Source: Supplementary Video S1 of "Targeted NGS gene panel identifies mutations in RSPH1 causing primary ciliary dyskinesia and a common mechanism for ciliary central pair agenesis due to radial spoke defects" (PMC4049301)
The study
The authors sequence a panel of candidate genes in people with primary ciliary dyskinesia (PCD), an inherited disease of motile cilia, and examine the structure, protein content and movement of airway cilia from individuals carrying variants in RSPH1, a gene for a protein of the ciliary radial spoke head.

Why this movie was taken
It records the movement of living respiratory cilia from one affected individual (166 II:1), who carries two different RSPH1 variants (a splice-site change, c.275-2A>C, and a nonsense change, p.Trp94*). Epithelial cells were taken from the nose and filmed by high-speed light microscopy; the methods give 37°C for beat analysis. There is no fluorescent marker: the image is plain greyscale transmitted light. A single view is shown inside a black border, with the ciliated edge of the epithelium seen from the side. A top view of the same individual and a side view from an unaffected control are separate movies. Frame interval, playback speed and scale are not stated; 101 frames.

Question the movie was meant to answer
Seen from the side, how do this individual's cilia move, in the shape and size of their stroke and in relation to their neighbours?

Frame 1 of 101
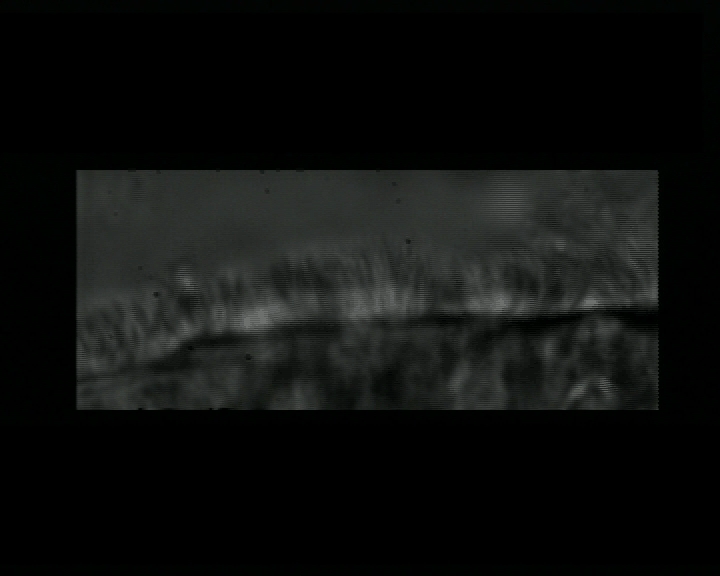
This is a strip of nasal epithelium whose multiciliated cells carry a dense, nearly continuous fringe of cilia on their apical surface, so assembling cilia has not failed in this individual. The dark line marks the apical border, with the cell bodies beneath it and the airway-facing fluid above; contrast comes only from differences in how these structures refract light.

In healthy airways, dynein arms slide the nine outer doublets of each axoneme. Radial spokes, whose heads face the central pair, help restrict which dyneins act and when, giving a nearly planar beat: an extended effective stroke, then a bent recovery stroke. Neighbours beat slightly out of phase, as a metachronal wave that moves mucus. RSPH1 belongs to the spoke head, and both variants here probably leave little normal protein. The dynein motors could still work but be poorly steered, so the test is whether the stroke shrinks, stiffens or changes path.

At this instant most shafts stand fairly upright, while some toward one end of the strip curve or lean. That mixture could be different beat phases, different orientations or differing stiffness. One frame cannot separate these, nor show whether any cilium is moving, and a side view would only partly reveal a rotating stroke.

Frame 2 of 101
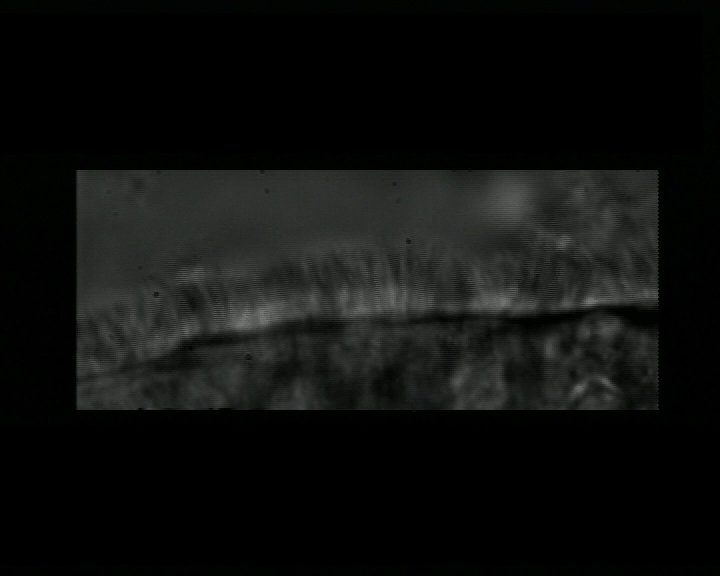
The cilia are moving: the fringe has rearranged from one frame to the next, while the apical border and the structures inside the cell bodies hold nearly the same place. The displacement therefore belongs to the shafts and is not explained by drift of the whole strip. At the end where shafts leaned most, several have changed angle and some now stand more upright, though a lean remains. Mid-strip, the shafts still stand close to upright and their pattern has shifted only modestly.

At least some dyneins are therefore probably still sliding doublets and bending axonemes, which argues against complete paralysis here and fits a spoke-head fault that affects control more than power. Passive swaying in moving fluid remains possible until the motion is seen to reverse repeatedly. With the frame interval unknown, two positions cannot give stroke size, beat frequency or an effective direction, and no travelling wave between neighbours can be read yet.

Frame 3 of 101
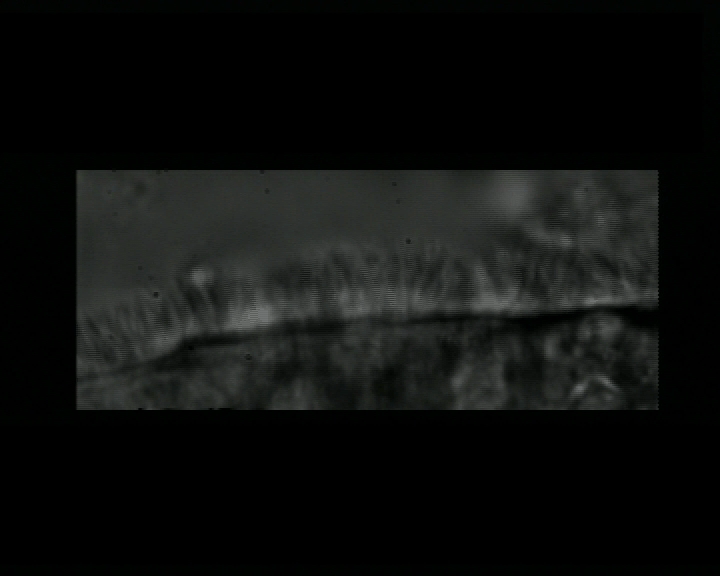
Neighbouring groups of cilia now lean opposite ways, but both have just moved in the same direction. At the outer edge of mid-strip, shafts that stood nearly upright have swung away from mid-strip, toward an adjacent bundle that leans back toward them. That bundle has itself come slightly more upright, so the two converge above the apical border mainly because the bundle rests at a different angle. Cilia at the far end of the strip, beside the step in that border, have meanwhile swung into a more uniform slant away from mid-strip. The apical border stays put, so the shafts themselves are moving.

A steady current would not by itself hold close neighbours at opposite leans, so different anchoring or orientation of the two groups is likely. A shared push on both is not yet excluded, however, and reversals are needed to show active dynein-driven bending. The clearest shafts look fairly straight while tilting, which could mean a stiff stroke or a rotating one seen edge-on, but interlacing blurs their curvature. Full cycles are needed to separate these.

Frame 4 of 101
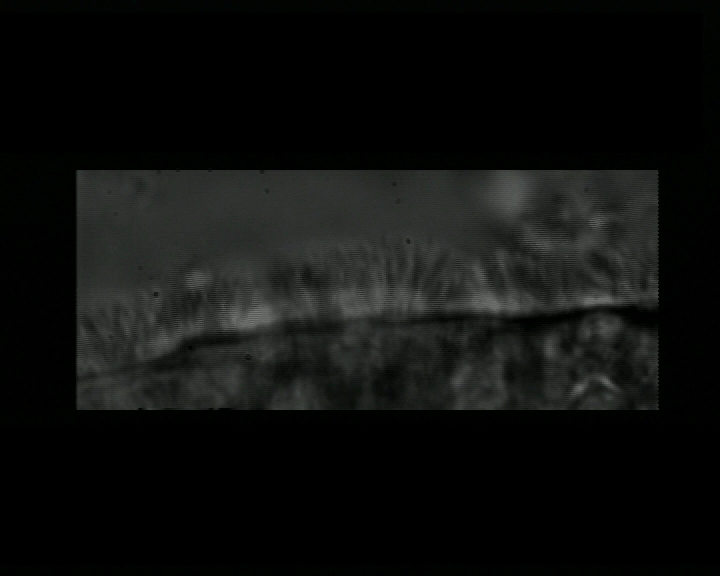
Neighbouring cilia beyond mid-strip have come closer to the same phase. In the bundle that leans back toward mid-strip, shafts diverged above the apical border one frame ago; now at least two stand nearly parallel, both tilted toward mid-strip. The mid-strip cilia still fan toward them, so alignment is local and the two groups still converge.

At the far end beside the step, the uniform slant has broken up into a mixture of upright and leaning shafts. Having become more upright, then slanted, and now partly upright again, that group appears to reverse direction, which favours dynein-driven oscillation over a steady current. Individual shafts cannot be followed with certainty, and sparse sampling could hide whole beats.

The clearest shafts look fairly straight and pivot near their bases without an obvious recovery-stroke bend. That would suit a stiff stroke or a rotating one seen edge-on, as expected if spoke-head control is weakened, but a healthy effective stroke is also straight.

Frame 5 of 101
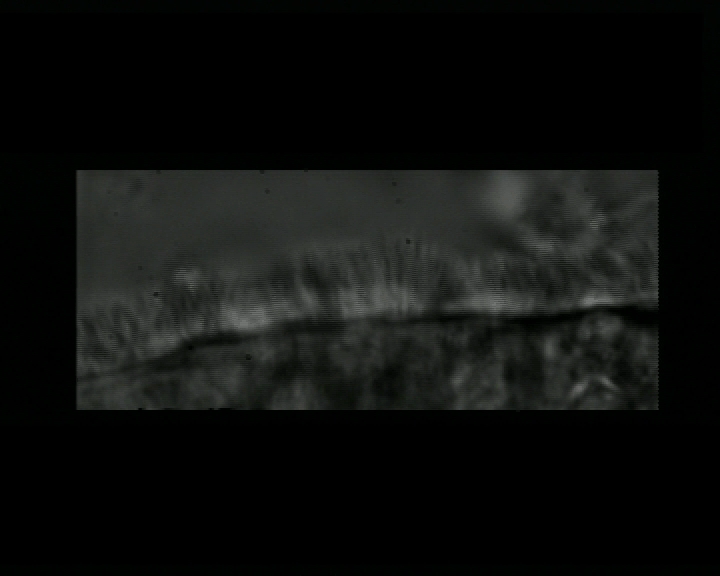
The mid-strip cilia have swung back. Over the previous two frames their outer shafts fanned toward the neighbouring bundle, and now most of them stand close to upright again or lean slightly away. With the group beside the step, that makes two places where tilt has reversed while the apical border stayed put, so active dynein-driven oscillation is now more likely than a steady push from the fluid.

The neighbouring bundle has swung the same way at the same time. Its shafts, already tilted toward mid-strip, now lean that way more strongly, by roughly 30 degrees. Over these few frames the two groups therefore look nearly in phase, and their convergence one or two frames ago probably came from different resting leans more than from opposed timing. Such close agreement between neighbours would fit ordinary local coupling.

The returned mid-strip shafts look straight and nearly full length, with no bend folded low over the surface. That modestly supports a stiff or rotating stroke from poorly steered dyneins, but a bent recovery could have passed between frames, and interlacing blends two moments within each one.

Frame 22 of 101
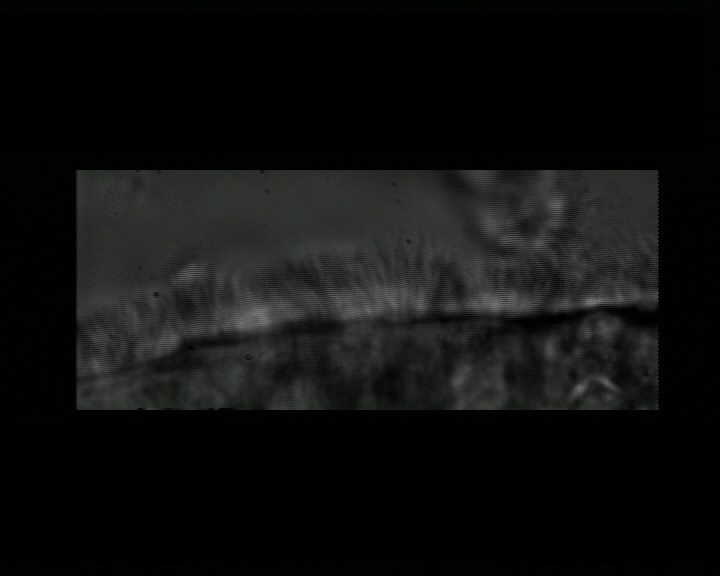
The cilia have kept beating without slowing or stopping: along most of the strip they have completed about four more cycles, against a still apical border, and the fringe keeps its height. This sustained reversal makes dynein-driven beating much more likely than passive sway. The rhythm is not the same everywhere. The far-end group beyond the step repeats about every three frames, while mid-strip and the bundle beyond it repeat about every four, so the far end has no lasting phase relation with the rest.

The load at the ciliary tips behaves in two ways. The small bright body near the step rocks with the shafts but has not been carried along the epithelium, so it is probably attached. Loose material beyond mid-strip, perhaps mucus or shed cells, deforms about once per beat, yet it has also drifted toward mid-strip by about 0.4 of a ciliary length. The cilia may be transporting it weakly, but background flow or settling could do the same, so this does not measure propulsion.

Some shafts beneath the loose material curve gently along their length, so my earlier impression of straight, pivoting shafts does not hold everywhere.

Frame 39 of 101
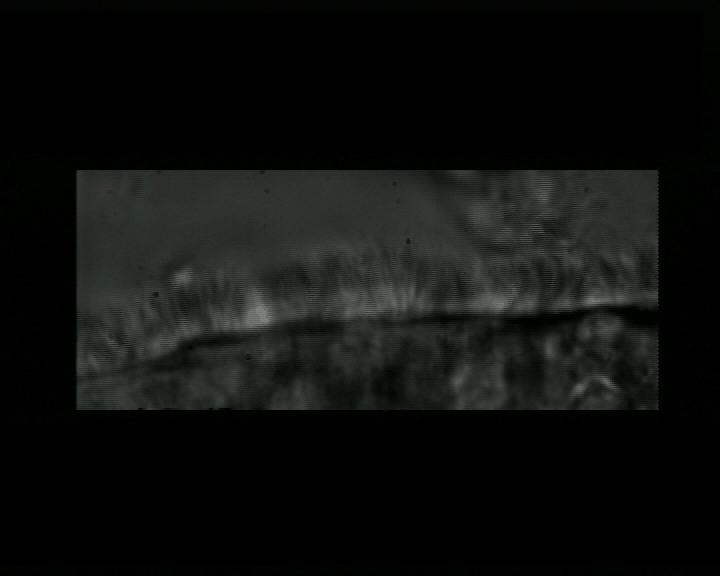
The cilia are still in the same beating state: the fringe keeps its height and density, the apical border stays still, and no group has stopped. Dyneins are evidently still receiving ATP and producing repeated bends. The far-end group still cycles faster than the rest.

The small body near the step gives a rough measure of the stroke. In the latest cycle it rocks toward mid-strip and returns by about a quarter of the local ciliary length, and it remains over the same cells after many beats. A healthy effective stroke would usually sweep tips farther, so this suits a reduced or partly rotating stroke from weakened spoke-head control. Attachment and load could restrict it too, and motion toward or away from the viewer is hidden.

The loose material beyond mid-strip deforms with each beat and is still drifting toward mid-strip, by about a further fifth of a ciliary length, more slowly than before. Weak transport by the cilia or a fading background flow would both fit.

Beneath that material, shafts curve, look straighter, then curve again, so these axonemes probably bend actively and are not fixed in a bent shape.

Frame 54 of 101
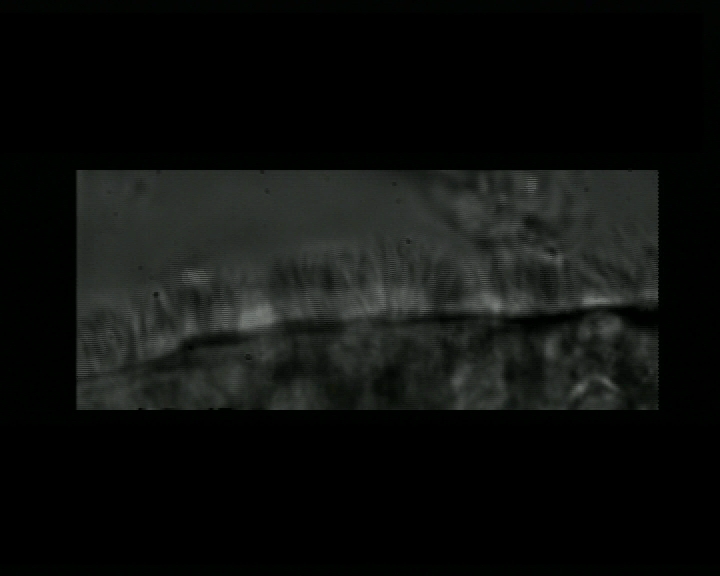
The cilia are still beating in the same state: no group has stopped, the fringe keeps its height, and the small body near the step remains over the same cells after many more strokes. This steadiness points to a stable altered beat, with no sign of failing energy supply.

The body's stroke is even. Across these beats it takes about two frames to move toward mid-strip and about two to return, and interlacing sometimes catches it as a double image of two successive moments. No faster leg marks an effective stroke in its sideways motion. That fits a symmetric or rotating tip path, although a load that lags its cilia could smooth out an uneven stroke. The excursion is about three-tenths of ciliary length.

Over the same cycle, the loose material beyond mid-strip deforms and largely recovers, with only a slow remaining drift toward mid-strip, while shafts beneath it slant, straighten and slant again from fixed bases. These shafts and the body share a period of about four frames and stay in step, whereas the far-end group keeps its faster rhythm. A rhythm that is regular within a group therefore persists, while stroke size and possibly path are affected.

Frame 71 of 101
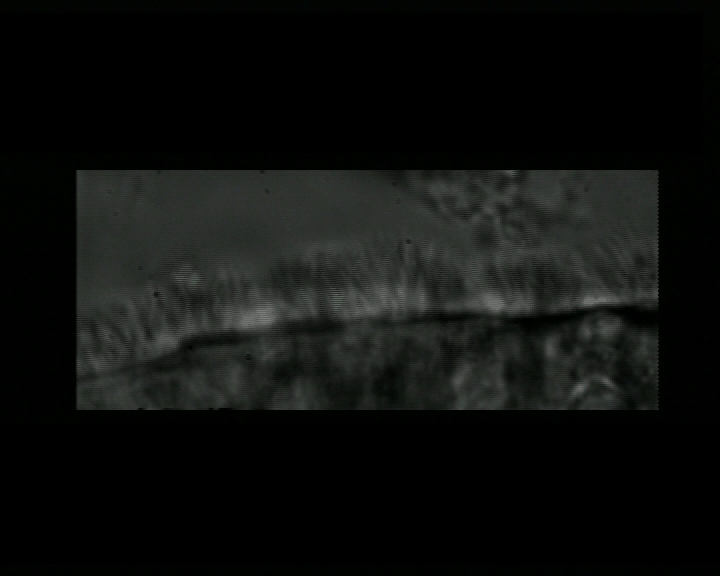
The cilia keep the same steady beat, with no group stopped and no loss of height in the fringe. The small body near the step again moves toward mid-strip over about two frames and back over about two, covering about three-tenths of ciliary length. The sideways stroke of this patch therefore still shows no fast and slow leg, which fits a symmetric or rotating path. With only about four positions per cycle, aliasing could still mislead about the rate and the sense of any rotation.

The loose material now sits higher above the cilia beyond mid-strip and further toward mid-strip, by about a quarter of a ciliary length each way once the cyclic stretching is averaged out. Within each beat its strands still stretch down toward the tips, then draw back into a compact clump. It is probably elastic mucus that is loosening from the tips and being drawn away, though it may also be held from above. Because it both moves and is tethered, it is poor evidence either for or against propulsion. A bright fragment near those tips has disappeared, perhaps by leaving focus. The small, persistent stroke still fits working dyneins with weakened spoke-head control.

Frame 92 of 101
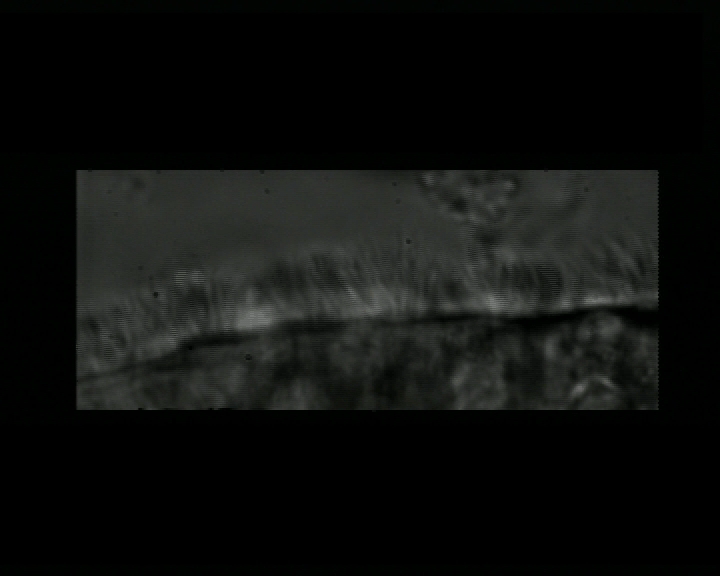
The cilia keep the same steady beat, and the tissue shows no sign of failure: the fringe is as tall and dense as before, and every group still moves. The small body near the step again covers about a quarter to three-tenths of ciliary length, and the two moments blended in this single frame catch it near both ends of its path. That is one of several ways the sampling falls across a beat; averaged over many beats, the two directions still take equal time.

The body's path is not quite a line. In most beats it moves toward mid-strip slightly farther from the cell surface and returns slightly closer to it, tracing a flat loop. A slightly bent return or a rotating tip seen nearly edge-on could each produce this.

Beneath the tethered mucus, shafts bow, straighten and bow again at about the same phase of the cycle, so those axonemes still bend actively and are not uniformly stiff. The mucus stretches toward the tips and recoils, its drift along the strip has almost stopped, and its dark knot hangs over the same cells as before. The dyneins therefore probably keep a regular rhythm while weakened spoke-head control limits or redirects the stroke.

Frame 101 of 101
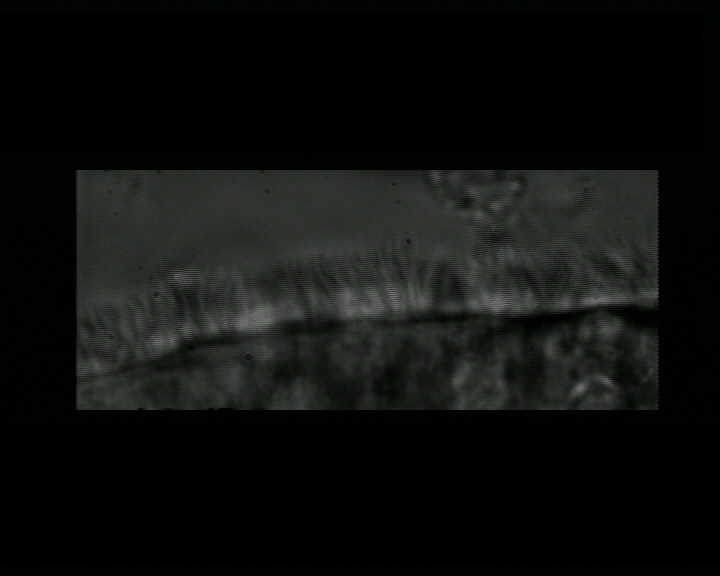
The cilia beat to the end without slowing, and this last cycle shows how unlike the stroke is from place to place. At the far edge of the mid-strip group, shafts go from near upright to fanning almost 30 degrees toward the neighbouring bundle, then stand up and lean away, reopening a gap beside it. Those tips probably cover about half a ciliary length or more, against about three-tenths at the small body near the step, so an estimate from that loaded patch should not stand for the whole strip.

The body moves toward mid-strip over about two frames and returns over about two, turning at about the same moment as the mid-strip shafts. These separated groups thus share a rhythm and a direction of motion, and the bundle beyond mid-strip swings with them from a different resting lean. The rhythm does not extend to the ends. Beyond the step the cilia still beat about once every three frames, and the outermost cilia past the bundle beat about once every five.

Overall, dynein power and timing persist, with largely straight shafts and little deep recovery bending visible. Weakened spoke-head steering fits, and circular motion has been reported in patients with RSPH1, RSPH4A or RSPH9 variants (PMC7147805), but confirming rotation or reduced amplitude needs the top view and the control.

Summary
Multiciliated nasal cells keep working cilia despite this person's RSPH1 variants. Dynein arms slide the axoneme's doublets, and radial spokes, working with the central pair, control which dyneins act. The cilia form a dense fringe (frame 1) and shift against a still apical border by frame 2. Mid-strip shafts fan toward a neighbouring bundle (frames 3–4), then both groups swing back together (frame 5). This cycling lasts to frame 101 without slowing, so it is probably dynein-driven, with ATP supply holding up. Most of the strip repeats about every four frames, but the far end beyond the step repeats about every three and the outermost cilia at the other end about every five. Most clear shafts look straight, although some beneath mucus bow and straighten (frames 22–92). A small body near the step rocks by about three-tenths of ciliary length yet stays over the same cells. Loose mucus deforms with each beat and drifts toward mid-strip, quickly at first (frames 1–25), more slowly to about frame 71, and hardly at all afterwards. Real times are unknown because the frame interval is unstated.

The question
Partly answered. These cilia beat persistently, with largely straight shafts and little deep recovery bending visible (frames 4, 5 and 101). In the unaffected side view, by contrast, cilia slant and fold low over the surface. Tip excursion is about 0.2–0.4 of ciliary length at the loaded patch near the step, but probably half or more at the edge of the mid-strip group (frame 101), so a uniformly reduced stroke is not established. The central groups stay in step; their convergence (frames 3–5 and 101) mainly reflects different resting leans. The groups at the two ends keep other rhythms, so coordination is local and does not extend along the strip. A stiff or rotating stroke from weakened spoke-head control fits, and circular motion is reported in RSPH1 patients (PMC7147805), but side view and sparse sampling hide the path. The top view of this person also shows patches with separate rhythms, and tips there move by similar amounts in both directions in some patches, which suits rotation without proving it. The control is sampled much more finely and its scale is unknown, so frequency and amplitude cannot be compared.

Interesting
First, the small body takes equal time in both directions, but in most beats it moves toward mid-strip farther from the surface and returns closer to it, a flat loop. A tip that rotates nearly edge-on, or a weak bent return, may survive. Confidence is low to moderate, because about four samples per cycle could reverse the apparent sense of the loop. Filming faster and tracking tips in both views would test it.

Second, the mucus moves nearly a ciliary length toward mid-strip and then stalls while the beat continues unchanged. Weak transport may remain, or a background flow may have faded. The steady beat during the stall argues against a simple link between beating and drift, though tethering could stop it. Confidence is low. Tracer beads over washed epithelium, with control and stopped cilia, would separate these.

Third, the strip beats at several rates. Neighbouring cells may differ in residual spoke-head protein, load or sampling damage, and poor coupling may keep them from sharing one rhythm. Confidence in the different rates is fairly high, and in any cause low. The same cells could be filmed with and without mucus, then stained for RSPH1 and other spoke-head proteins.

